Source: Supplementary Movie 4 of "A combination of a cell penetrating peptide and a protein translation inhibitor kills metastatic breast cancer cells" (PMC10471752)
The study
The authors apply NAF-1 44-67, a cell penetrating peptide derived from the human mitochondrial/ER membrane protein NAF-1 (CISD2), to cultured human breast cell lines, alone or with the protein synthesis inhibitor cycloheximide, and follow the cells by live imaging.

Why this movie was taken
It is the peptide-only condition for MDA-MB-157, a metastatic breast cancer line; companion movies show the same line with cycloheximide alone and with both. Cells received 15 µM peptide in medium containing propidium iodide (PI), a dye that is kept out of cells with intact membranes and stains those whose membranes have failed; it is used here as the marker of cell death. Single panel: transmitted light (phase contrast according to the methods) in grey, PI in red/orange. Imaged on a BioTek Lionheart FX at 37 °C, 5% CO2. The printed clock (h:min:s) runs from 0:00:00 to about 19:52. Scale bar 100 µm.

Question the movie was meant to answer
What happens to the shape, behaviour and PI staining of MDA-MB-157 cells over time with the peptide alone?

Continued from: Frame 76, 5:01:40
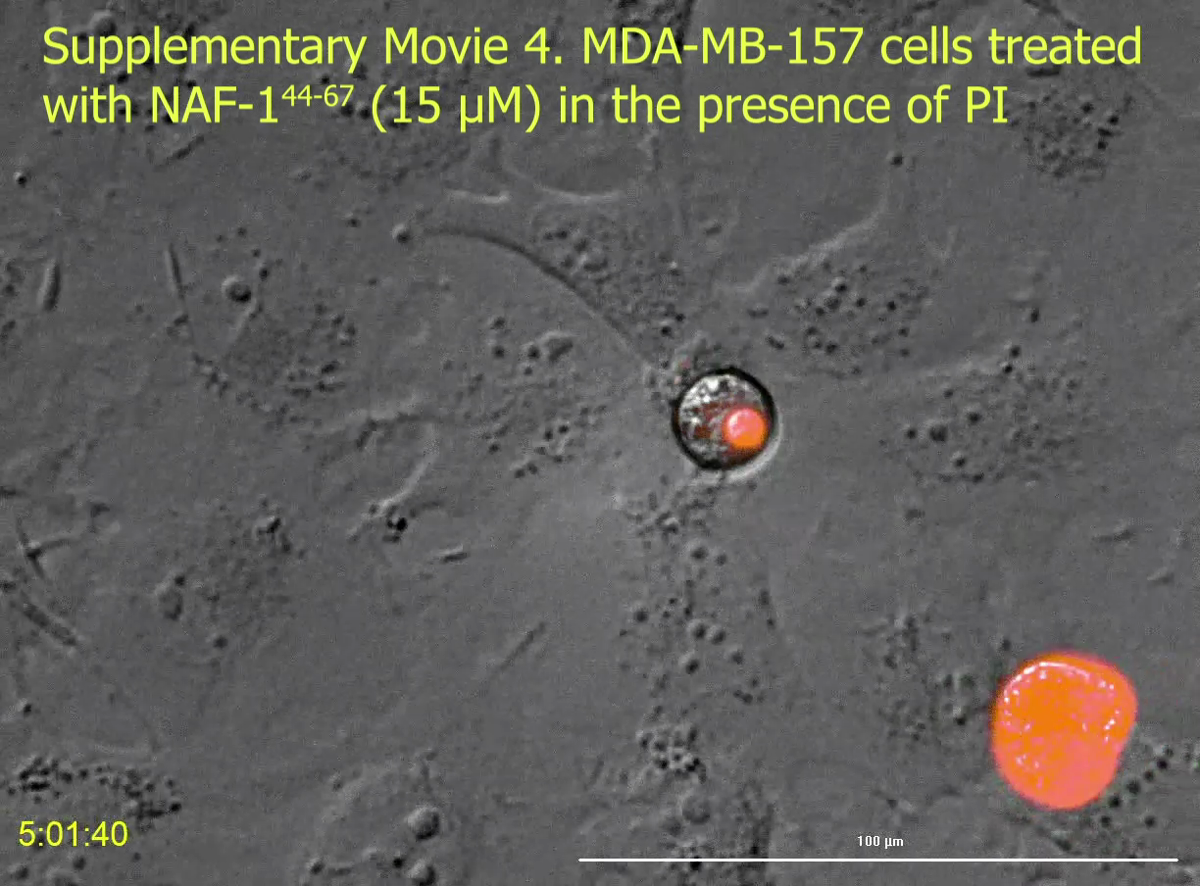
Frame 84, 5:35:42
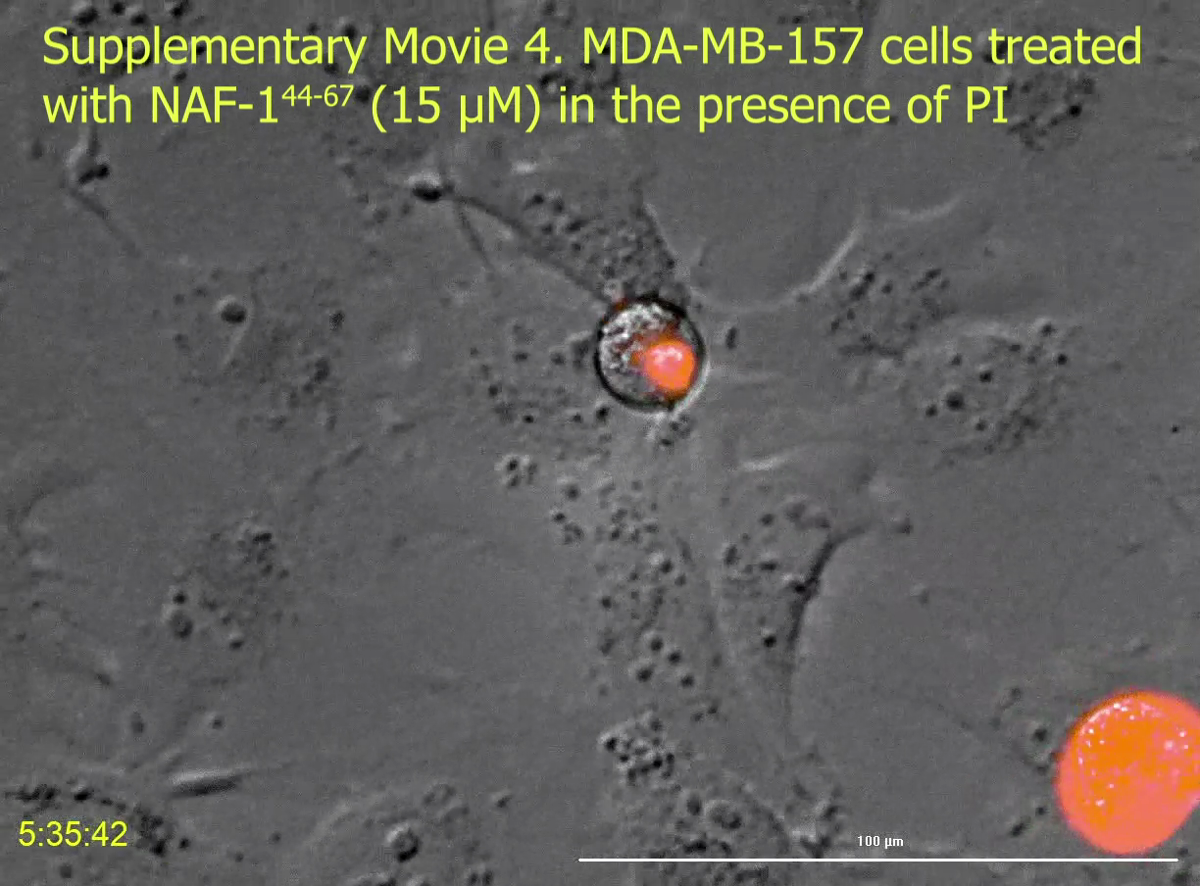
An attached neighbour of the first corpse pulls its trailing edge free and crawls away, so spread cells can still coordinate adhesion release and contraction after 5.5 hours of peptide. It ruffles by 5:16:14, draws into a compact granular body by 5:21:06, then elongates behind a concave, taut margin, ending about 30 µm away with a long tail and a lamella at its upper end. Such arcs usually reflect contractile actin strung between adhesions. The corpse, no longer pressed by this cell, drifts about 14 µm and loses its dent, supporting passive deformation.

The second dying body holds position until 5:30:50, then moves about 17 µm within five minutes while most neighbours stay put. The upper central cell shortens and tightens at that moment, so it probably hauled the body by a tether or contact. The PI-positive nuclear spot looks larger and less round, fitting slow further leakage, though tilt or glow could contribute. Cytoplasmic PI stays weak.

No spread cell takes up PI.

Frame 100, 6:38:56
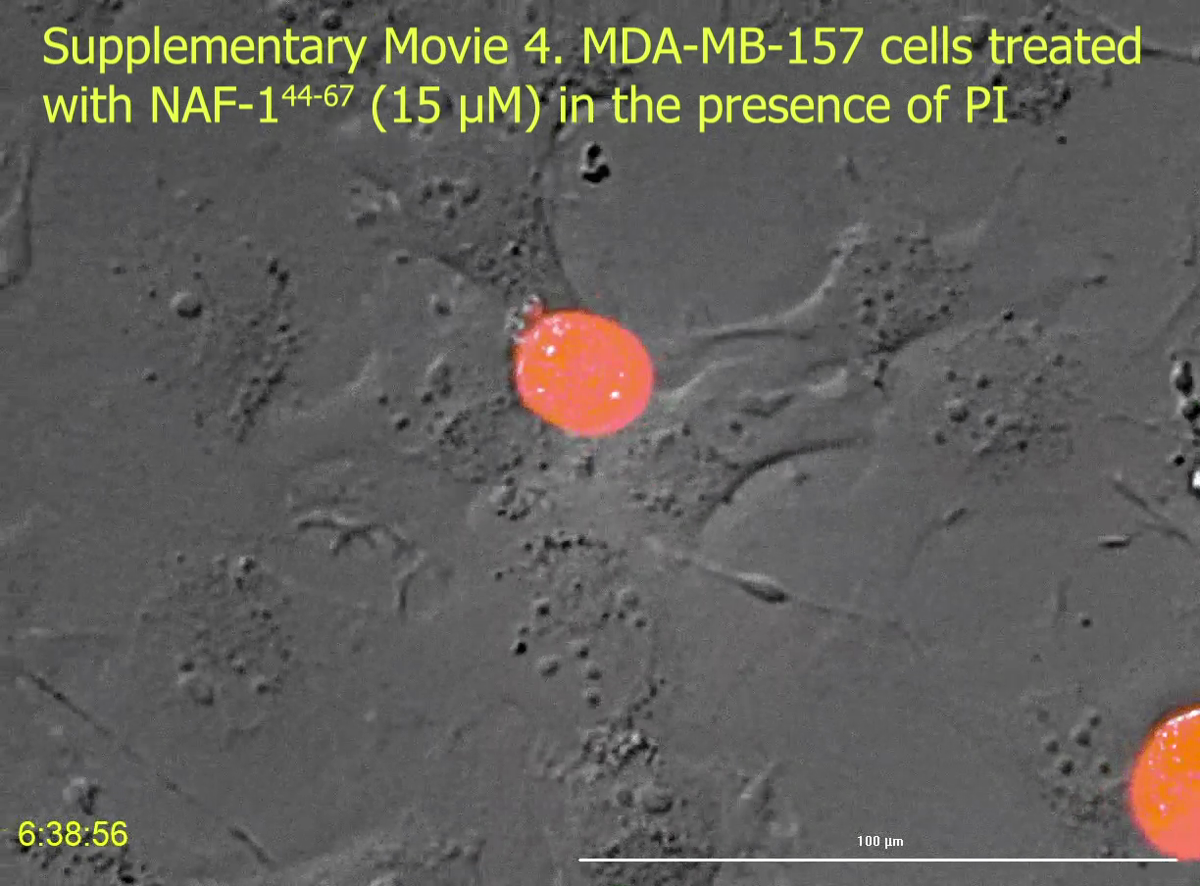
The second dying cell now loses its membrane barrier completely, and the last step is abrupt. At 5:35:42 PI still marks mainly the nucleus, yet by 5:45:26 the whole body fluoresces, and it widens from about 18 to 22 µm by 5:55:10, then holds that size. Dye entry with swelling suggests large-scale rupture, with water following the dye in, although glow may add some width. After blebbing and hours of limited leakage, this fits secondary necrosis of an apoptotic-like cell, but no caspase marker tests that. It corrects my expectation of gradual worsening: a partial leak gave way within ten minutes, as in the first cell.

A cluster of probable blebs or debris, partly PI-positive, stays at the corpse's border with the upper central cell, consistent with a persistent contact. The cell below and to its right draws its body upward about 20 µm, leaving a long, beaded tail, and its right-hand neighbour extends processes toward the corpse. None visibly engulfs it, and all spread cells still exclude PI.

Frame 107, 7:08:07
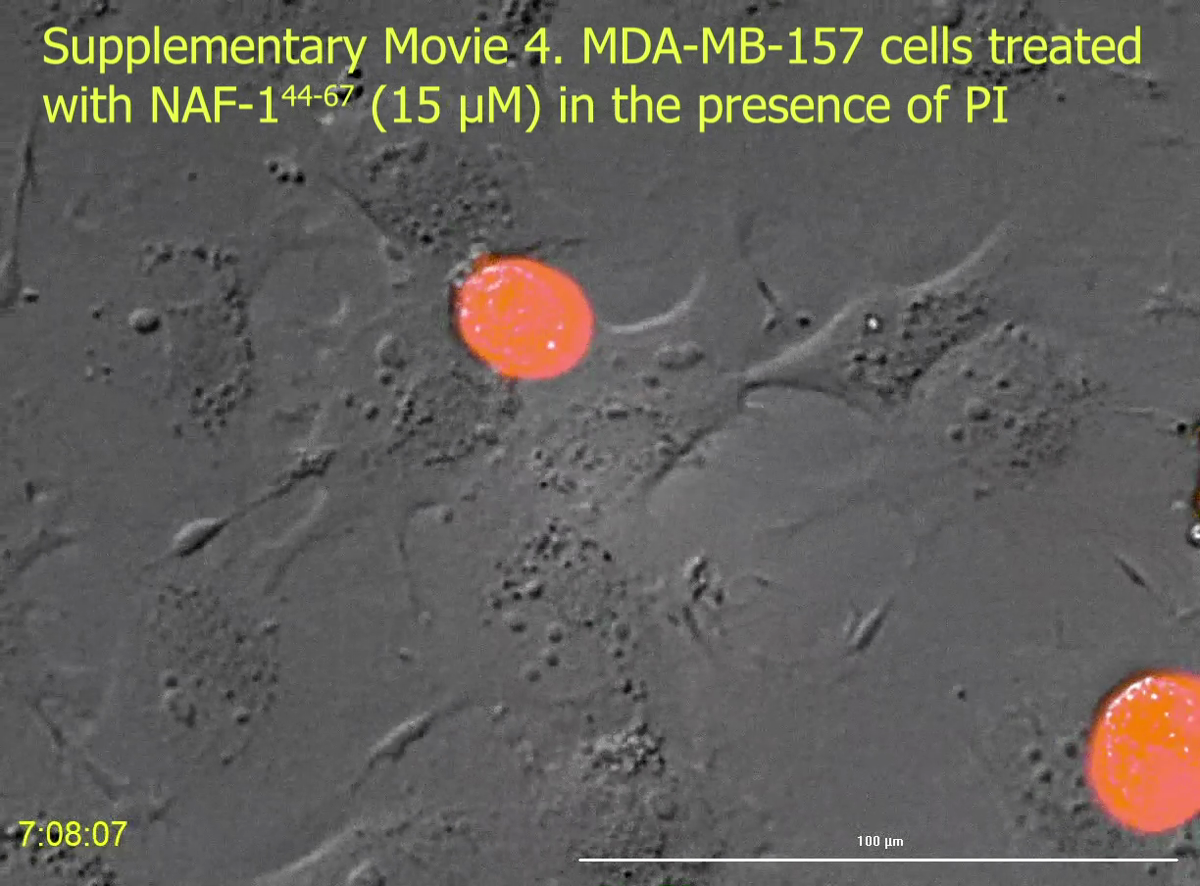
The attached cells are still turning over their adhesions after seven hours of peptide. The right-hand neighbour gives up its processes toward the second corpse, shortens into a thick-edged body by 6:53:32, then lengthens again with a tapered arm toward the central cell. Contraction followed by re-extension needs regulated actomyosin and ATP, so this is not terminal rounding. The central cell's long tail thins and breaks up by 7:03:16, leaving small isolated remnants, probably membrane pulled off at adhesions that did not release.

The second corpse moves about 11 µm toward the upper central cell between 6:43:48 and 6:53:32, then stops. The debris cluster stays at their shared border, supporting towing by a persistent contact. Neither corpse clearly swells further or loses PI.

Spread cells still exclude PI. A knobbly body at the field's edge, above the first corpse, shows a trace of PI at 6:58:24, possibly a third death, but too little is in view to judge.

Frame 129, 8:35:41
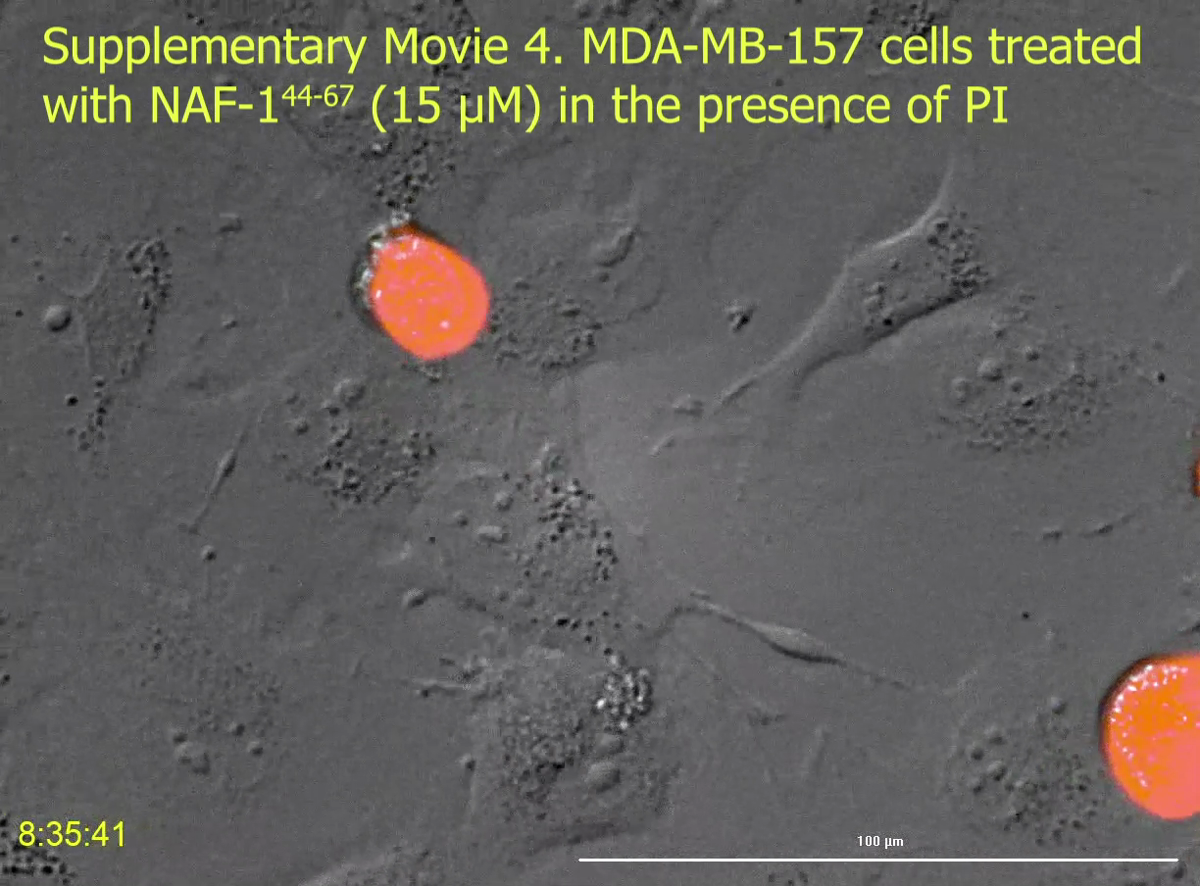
The attached cells keep cycling between contraction and spreading, so 8.5 hours of peptide has still not exhausted the survivors. The right-hand neighbour narrows into a long spindle by 7:37:19, flattens until its borders fade by 7:51:54, then pulls a concave, taut edge and re-extends an arm toward the centre. That needs repeated adhesion turnover and ATP-driven actomyosin.

The second corpse first drifts a little away, then moves about 10 µm between 7:51:54 and 8:06:30, just as the upper central cell draws its granular body back in the same direction. The knobbly debris stays between them and lines more of the corpse's edge, strengthening the towing idea; engulfment is not visible. The corpse becomes narrower without losing PI, probably deformed by traction.

PI signal recurs at the right-hand edge above the first corpse, making a third death more likely. A refractile, bleb-like cluster beside the lower cells remains PI-negative, so it could be debris or an early dying cell. No fully visible spread cell takes up PI.

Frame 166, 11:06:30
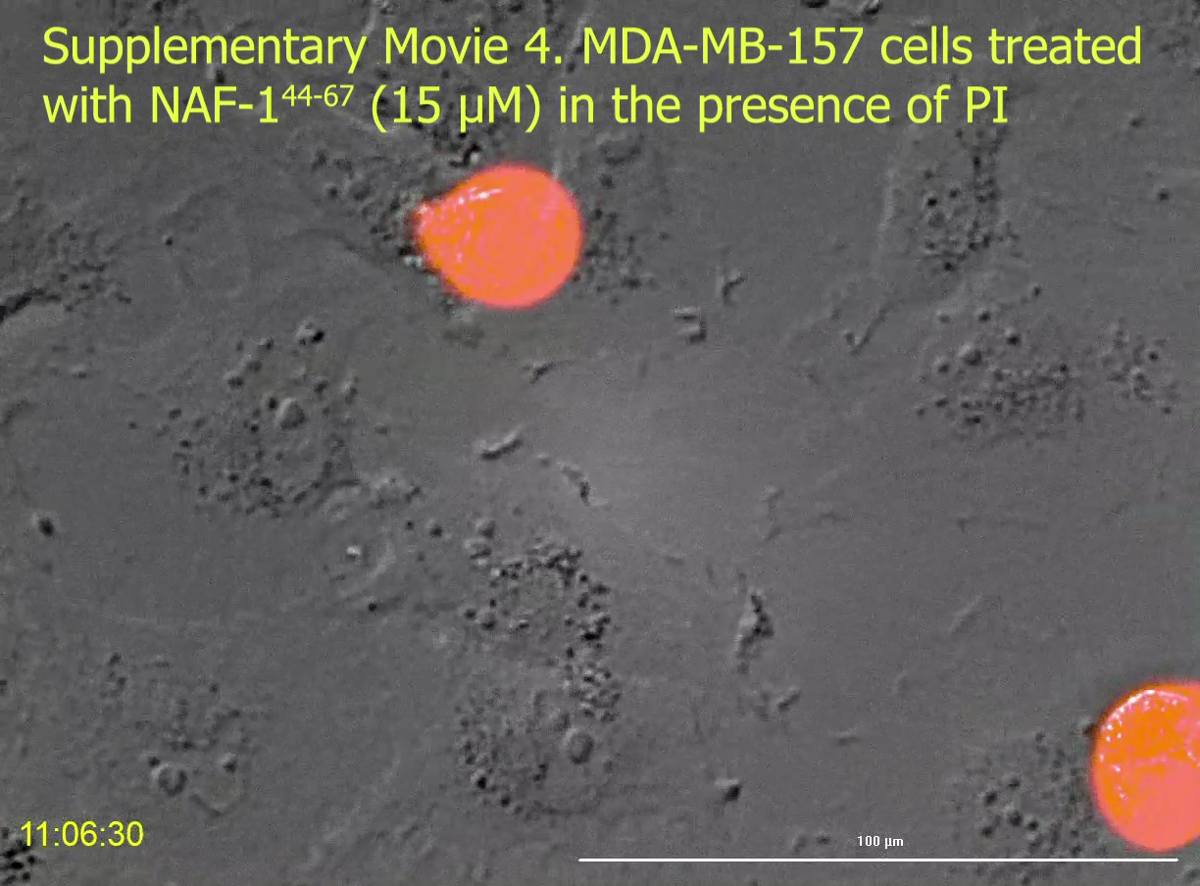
The second corpse is still tethered to the upper central cell at one pole, and this interval shows the link most clearly. That cell's granular body tapers onto the corpse's debris-lined tip by 9:00:01, and until 10:42:10 the two sway together, the corpse wandering back and forth by about 10 µm without separating. Then, mostly within 15 minutes, the corpse swings sideways: by 11:06:30 its centre has moved about 16 µm while its tip shifts only about 4 µm, so it pivots on the contact as a teardrop. This fits stretched membrane or adhesive debris at a fixed contact, and engulfment is still not visible. A second granular cell, with its own nucleus, now lies on the corpse's other side. The rounded part of the corpse widens gradually to about 24 µm, perhaps late swelling, though glow may contribute.

The survivors remain active. The right-hand neighbour sends a long arm to the centre by 9:24:19, pulls it back, then flattens by 11:06:30, with membrane fragments, probably retraction remnants, scattered across the centre. The cell below the corpse flattens until its nucleus shows within a ring of granules, so spread survivors look less contracted, not collapsed. The refractile cluster brightens and dims repeatedly, probably with focus, beside an intact rounded nuclear body and never takes up PI, so it is more likely vesicles or debris than a dying cell. No spread cell takes up PI.

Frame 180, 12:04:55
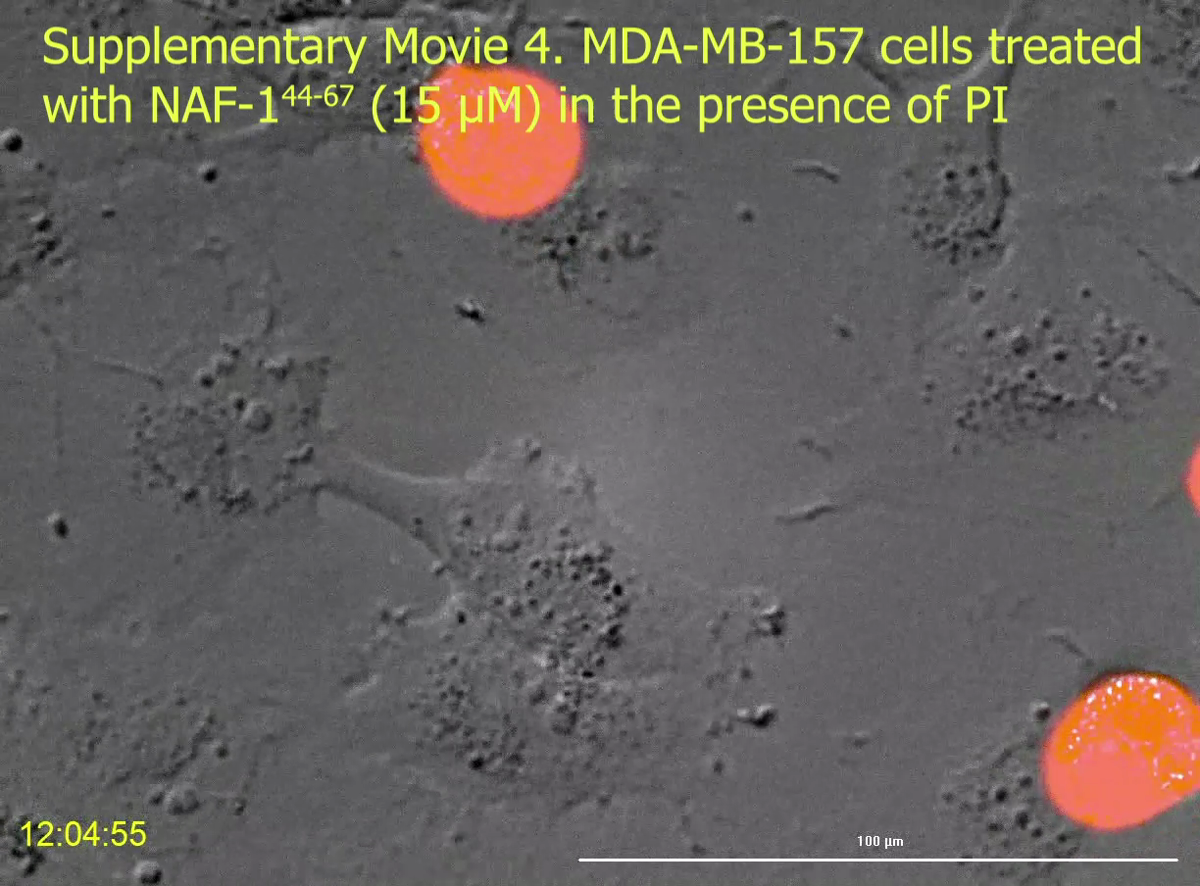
The upper central cell apparently drags the second corpse along by a strand under tension, the most direct sign yet of towing. A dark, straight strand extends from the corpse's debris-lined tip by 11:16:14, as that cell's granular body withdraws from it. The corpse moves about 16 µm toward the field's edge by 12:04:55 and loses its teardrop tip, so the pull has probably eased or changed direction. The strand could be a stretched cell process or adhesive membrane.

Below, two PI-negative cells become joined by a strap with concave edges by 11:35:43, and the central one ruffles along its upper margin. This fits actomyosin tension across a contact, with protrusion continuing beside it. Many of the central "fragments" appear and vanish within ten minutes, so some are probably ruffles of very thin lamellae, not the retraction remnants I proposed.

A strongly PI-positive body enters at the right-hand edge by 11:45:26, confirming at least one further death, though its timing is unknown. No spread cell takes up PI.

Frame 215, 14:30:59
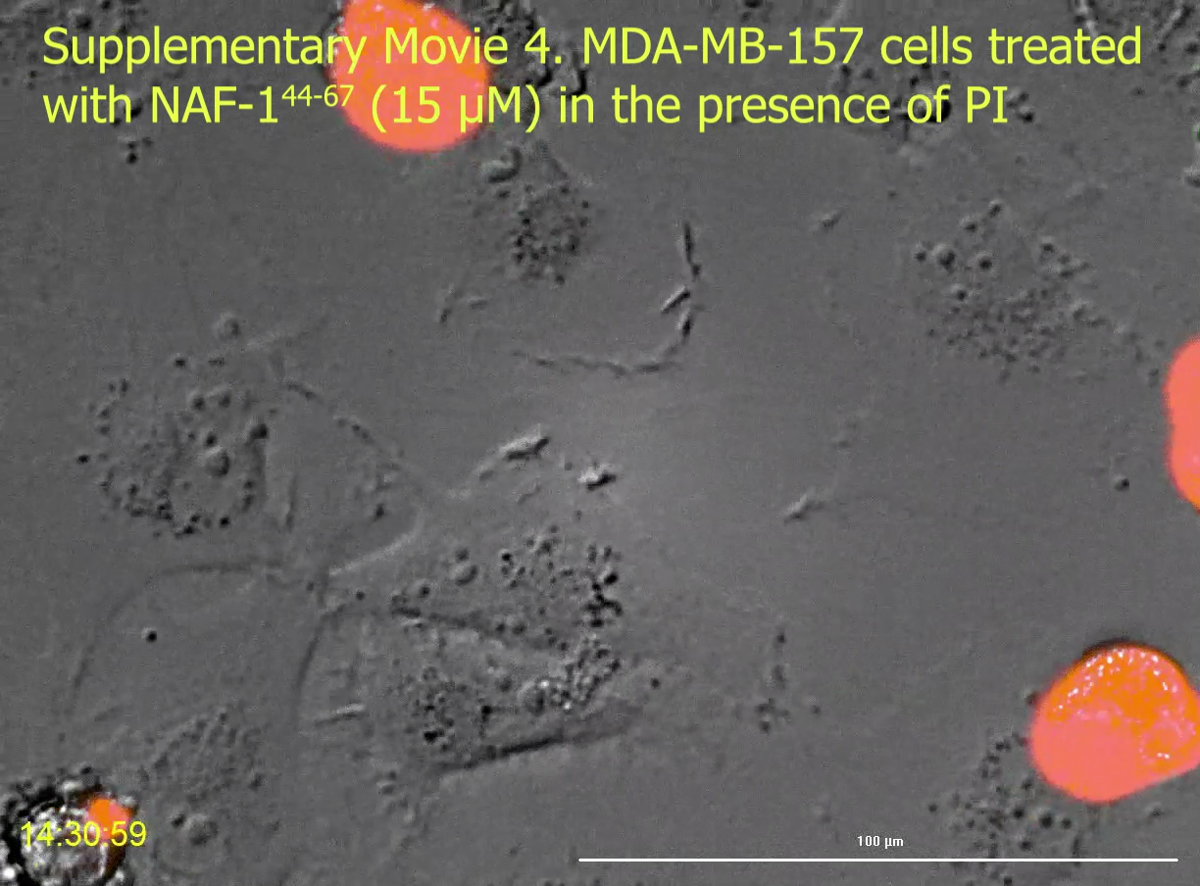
Another cell is dying at the lower left edge, and its damage is again strikingly uneven. A compact PI-positive body about 7 µm across appears at 12:53:37, followed by clustered blebs at 13:42:18 and, by 13:52:02, a refractile, knobbly cell that comes into view with the PI-positive body at its side. At 14:30:59 PI still marks mainly that side while most of the cell stays unstained. This resembles the second cell's partial-leak stage; the bright part is probably condensed nuclear material or a leaky apoptotic body, but the cell's earlier history lies out of view.

The spread cells remain PI-negative and mechanically active after 14.5 hours. The tense strap between two of them flattens into broad, thin lamellae, while the central cells develop a sharp ridge and taut lower margin, consistent with adhesion turnover and actomyosin tension.

The second corpse wanders, then moves about 20 µm toward the upper edge after 14:06:38. The granular cell beneath it is not the upper central cell, which withdrew toward the field's edge, but the neighbour that lay on the corpse's other side. It barely moves, so it is not doing the towing; debris or a cell above may be.

